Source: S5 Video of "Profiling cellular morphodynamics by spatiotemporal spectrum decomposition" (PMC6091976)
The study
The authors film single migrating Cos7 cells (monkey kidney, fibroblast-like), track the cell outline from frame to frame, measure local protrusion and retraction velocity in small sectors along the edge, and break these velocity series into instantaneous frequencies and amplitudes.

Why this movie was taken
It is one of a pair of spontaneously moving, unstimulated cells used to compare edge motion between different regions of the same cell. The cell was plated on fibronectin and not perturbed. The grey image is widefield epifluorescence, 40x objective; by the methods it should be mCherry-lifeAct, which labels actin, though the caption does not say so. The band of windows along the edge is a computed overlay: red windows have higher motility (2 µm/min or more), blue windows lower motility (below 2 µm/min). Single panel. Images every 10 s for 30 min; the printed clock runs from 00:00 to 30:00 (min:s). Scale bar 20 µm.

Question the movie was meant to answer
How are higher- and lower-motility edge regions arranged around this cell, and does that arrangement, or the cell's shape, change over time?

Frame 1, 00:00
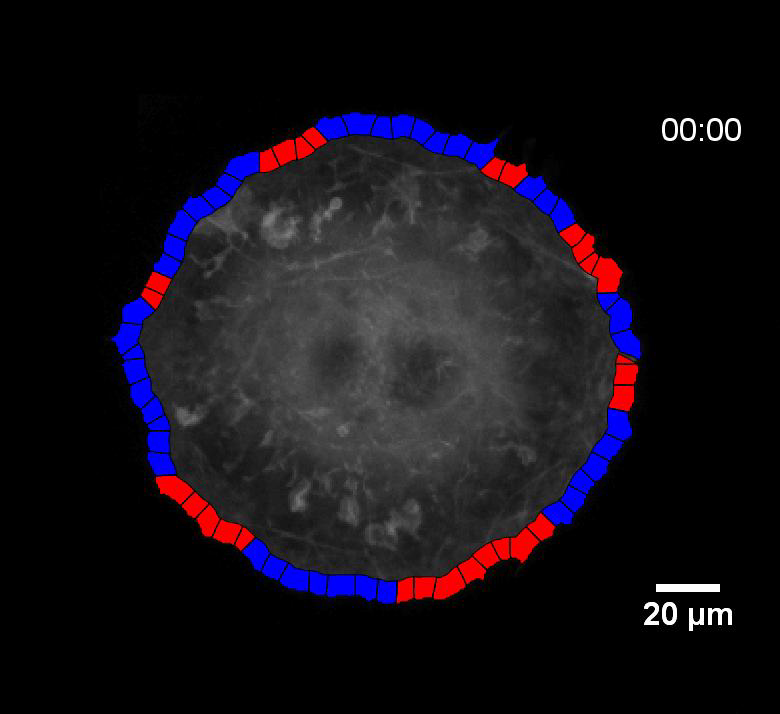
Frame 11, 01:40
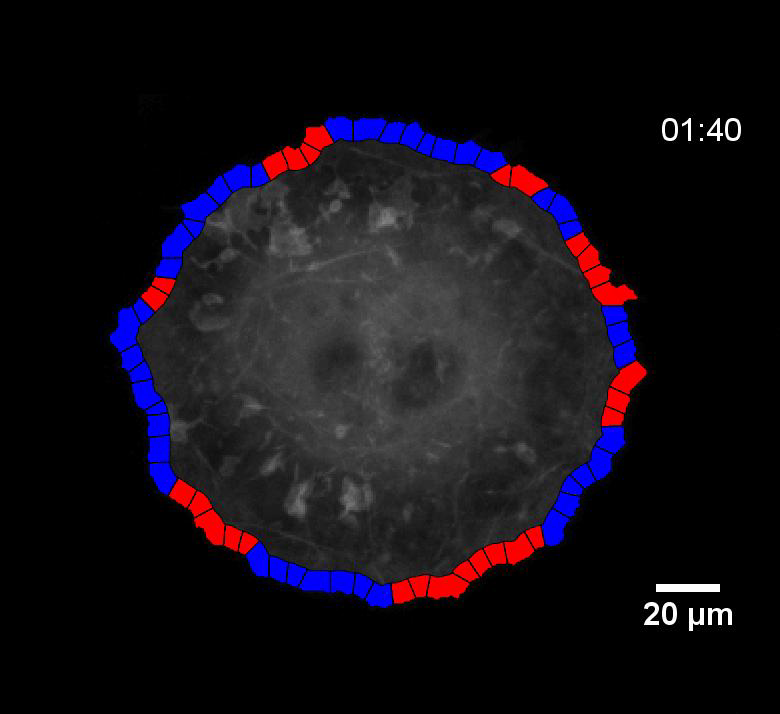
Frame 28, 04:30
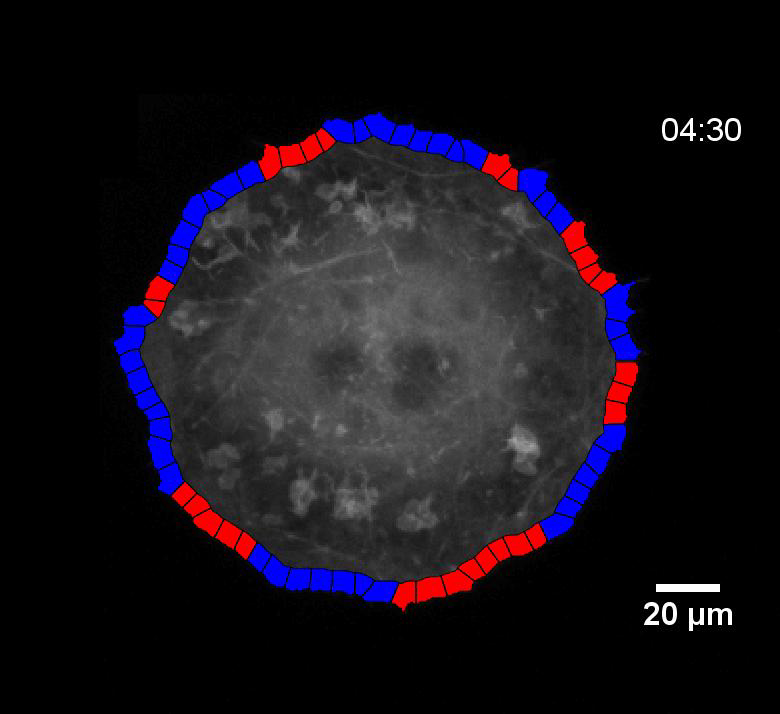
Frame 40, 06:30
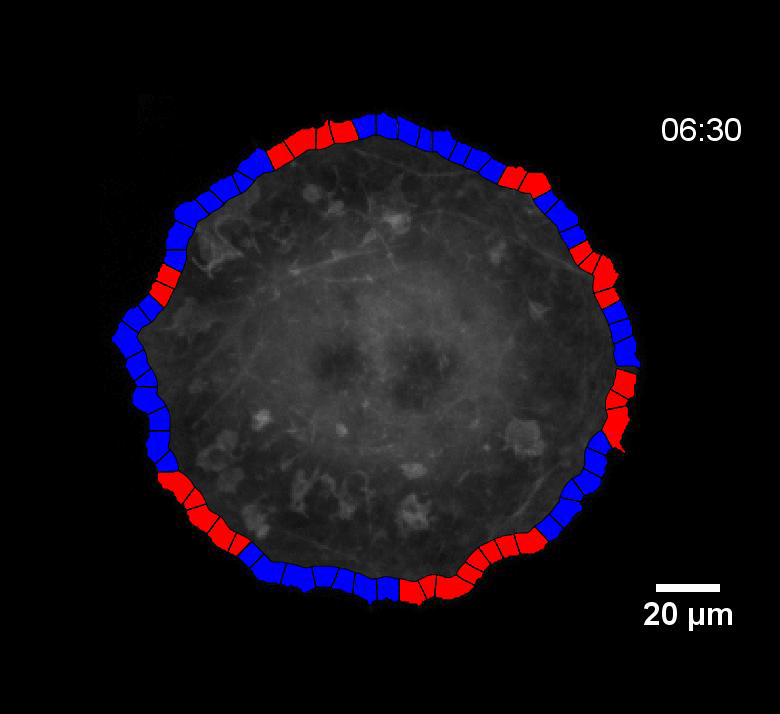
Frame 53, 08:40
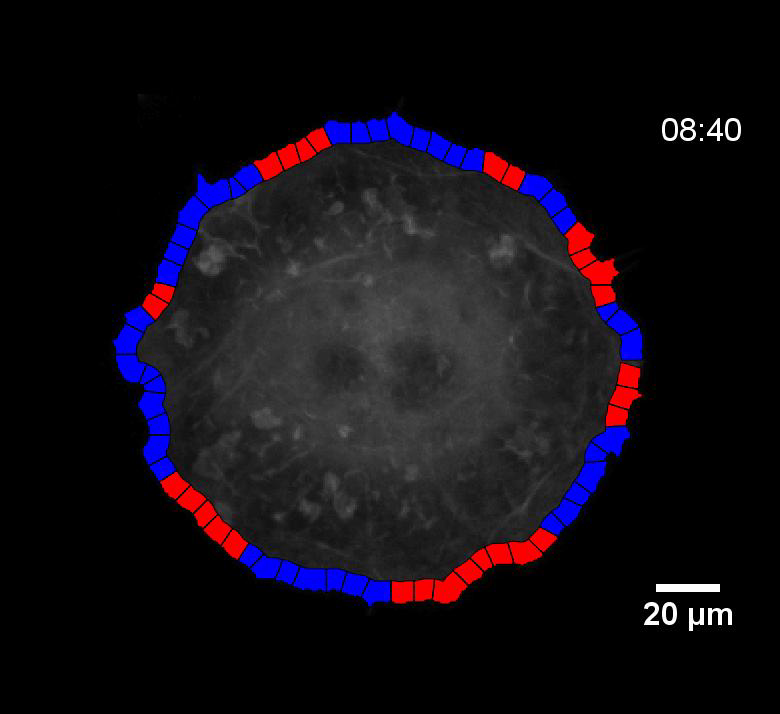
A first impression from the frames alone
A small oval actin ring stays at one spot for about 11 min or more, and the brightest upper patch later forms at almost the same site. In the fixed close-ups a small bright oval or ring, roughly 4-5 µm long, sits at nearly the same place in frames 1, 6, 11, 21, 26, 28, 42, 47, 52, 53, 57, 62, 63 and 67, while the ruffles around it change completely within minutes. A similar small ring may still be there around frames 83-90, and from about frame 93 to 134 the brightest compact upper patch gathers within a few micrometres of it. The notes treat dorsal patches as structures that move and last only minutes, so this one does not fit. Inference: it could be a stalled macropinosome that keeps its actin coat, a podosome rosette or other ventral adhesion, or actin around an attached particle. Any of these could act as a fixed seed that repeatedly starts dorsal ruffles. Continuity between sampled frames, and through the brighter patches that overlap it around frames 31-40, is not established.

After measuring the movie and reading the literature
Small actin oval holds still amid changing ruffles
In one quiet, rounded monkey kidney cell, one small oval of actin stayed within about 3 µm of one spot for about 16 minutes while ruffles around it came and went, until a neighbouring actin patch merged with it; there is no good evidence that it triggered new patches.

What this structure is could not be tested: the movie has one marker, no depth and no transmitted light. The seed idea could be tested, weakly, and was not supported. Everything below is one oval in one cell.

The movie shows a quiet, round Cos7 cell whose inner belt, between margin and nuclei, is full of short-lived actin patches. The first reader noticed one small oval that seems not to move, and proposed it as a possible fixed seed for later ruffles.

The oval is real. Frame-by-frame crops show it from the first frame to about frame 96, about 16 minutes. It is about 5-6 by 3-3.5 µm. Template matching follows it with a median correlation of 0.82, against 0.45 at 57 random sites, a comparison that favours the oval because the template came from it. It wanders by up to about 2.5 µm while nearby stress fibres stay within a pixel. It is the most persistent compact bright feature in the interior during the first 16 minutes. It is not alone, however: 35 of 2,425 tracked blobs last over 10 minutes and one near the nuclei lasts the whole movie, and a fixed-window test does not single it out. 'Ring' overstates it: the profile is a plateau with at most a slightly brighter rim. In frames 29-38 a patch covers it, and an oval of the same size and angle reappears; continuity there is inferred.

It brightens from frame 91, a patch descends from the margin, and by frames 98-103 the two form one column. The brightest upper patch then stays within 2-8 µm of the site, as the first reader said, but through a merger, not a visible birth.

New patches start no more often near the oval than at belt sites of the same depth, although some counts lean that way (lowest P about 0.1). Bright patches do dwell around it more than average (P 0.05), and even more after it has gone, which points to a busy region. Few events and no positive control mean a weak seed is not excluded.

The best guess, slightly under even odds, is a stalled dorsal cup or coated macropinosome; a ventral adhesion, an attached particle or a ruffle remnant remain open. The source paper's Figs 2 and 4 show this cell but do not mark the oval, and the passages read treat only the edge. No other movie could test repetition.

The nearest work opened shows small dorsal ruffles refiring at one spot and others stalling; pinned ruffles outlive normal ones, and macropinosomes can stay trapped in actin. Only the long duration of this single oval is left as new.

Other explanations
(a) Ventral adhesive or podosome-like structure, or small ventral actin rosette: about 20%. For: anchored, long-lived, fixed orientation. Against: COS cells without Src/PMA are not expected to make rosettes (established knowledge, recalled), it is hardly hollow, no substructure is seen. Untested in z.
(b) Actin around an attached particle or debris: about 15%. For: fixed shape and orientation for minutes, patches merge on it. Against: it is no longer distinct after about frame 98, and its shape changes. No transmitted light to test it.
(c) Remnant fold of the bright chain seen in frames 1-9 running to the lower left: about 15%. For: that chain and the tail. Against: the chain goes and the oval stays.
(d) Two or more ovals at one site, replaced under the patch in frames 29-38: under 5%; size, angle and place match on both sides, but it cannot be excluded.
(e) Drift, compression or overlay artefact: under 2%.

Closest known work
Nearest: PMC4289068 (opened at passages): circular dorsal ruffles in fibroblasts, including spontaneous ones on disk-like cells. Small ruffles reappear at the same position with a well-defined rhythm (mean period 6 min on disk-like cells); others stall near the cell edge for several minutes. Same: round cell, no stimulus, belt between nucleus and edge, activity returning to a site. Differs: here one small oval persists without visibly re-firing.
PMC5481797 (opened at passages): pinned or stalled dorsal ruffles live considerably longer than normal ones and fail at macropinocytosis. Differs: wavefronts pinned at the cell boundary.
PMC8590015 (opened at passages): actin-coated macropinosomes trapped near the membrane shed the coat around a pulse of about 40 s; without Phafin2 they stay coated and collapse. Differs: RPE1 cells, knockout, marker-proven.
PMC8203412 (opened at passages): premacropinosome cups that do not complete until Rac1 is turned off. Differs: macrophages, optogenetic forcing.
Abstract openings only: PMC5765046 (podosome rosettes), PMC3206032 (adhesive ventral waves), PMC8355319 (macropinosomes from colliding ruffles).
Left as new: only the duration of about 16 min for one small, nearly stationary oval in an unperturbed COS-7 cell.

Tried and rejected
First persistence map failed because the cell mask was empty; redone with a corrected mask. The blob linker joined the oval to the later patch, giving a 144-frame life; rejected as a lifetime because a check shows a merge at about frame 97. Half-maximum segmentation was unreliable when patches touched the oval (32 of 100 frames excluded). Seed hypothesis tested against belt sites and not supported. Fixed-window autocorrelation did not single out the oval. Seed-test caveats: starts touching an existing bright object are merged by the 3D labelling, so patches budding directly from the oval would be missed; events are few; there was no planted positive control, so its null carries limited weight. Inspection of frames 27-42 and 91-109 shows patches arriving rather than budding.

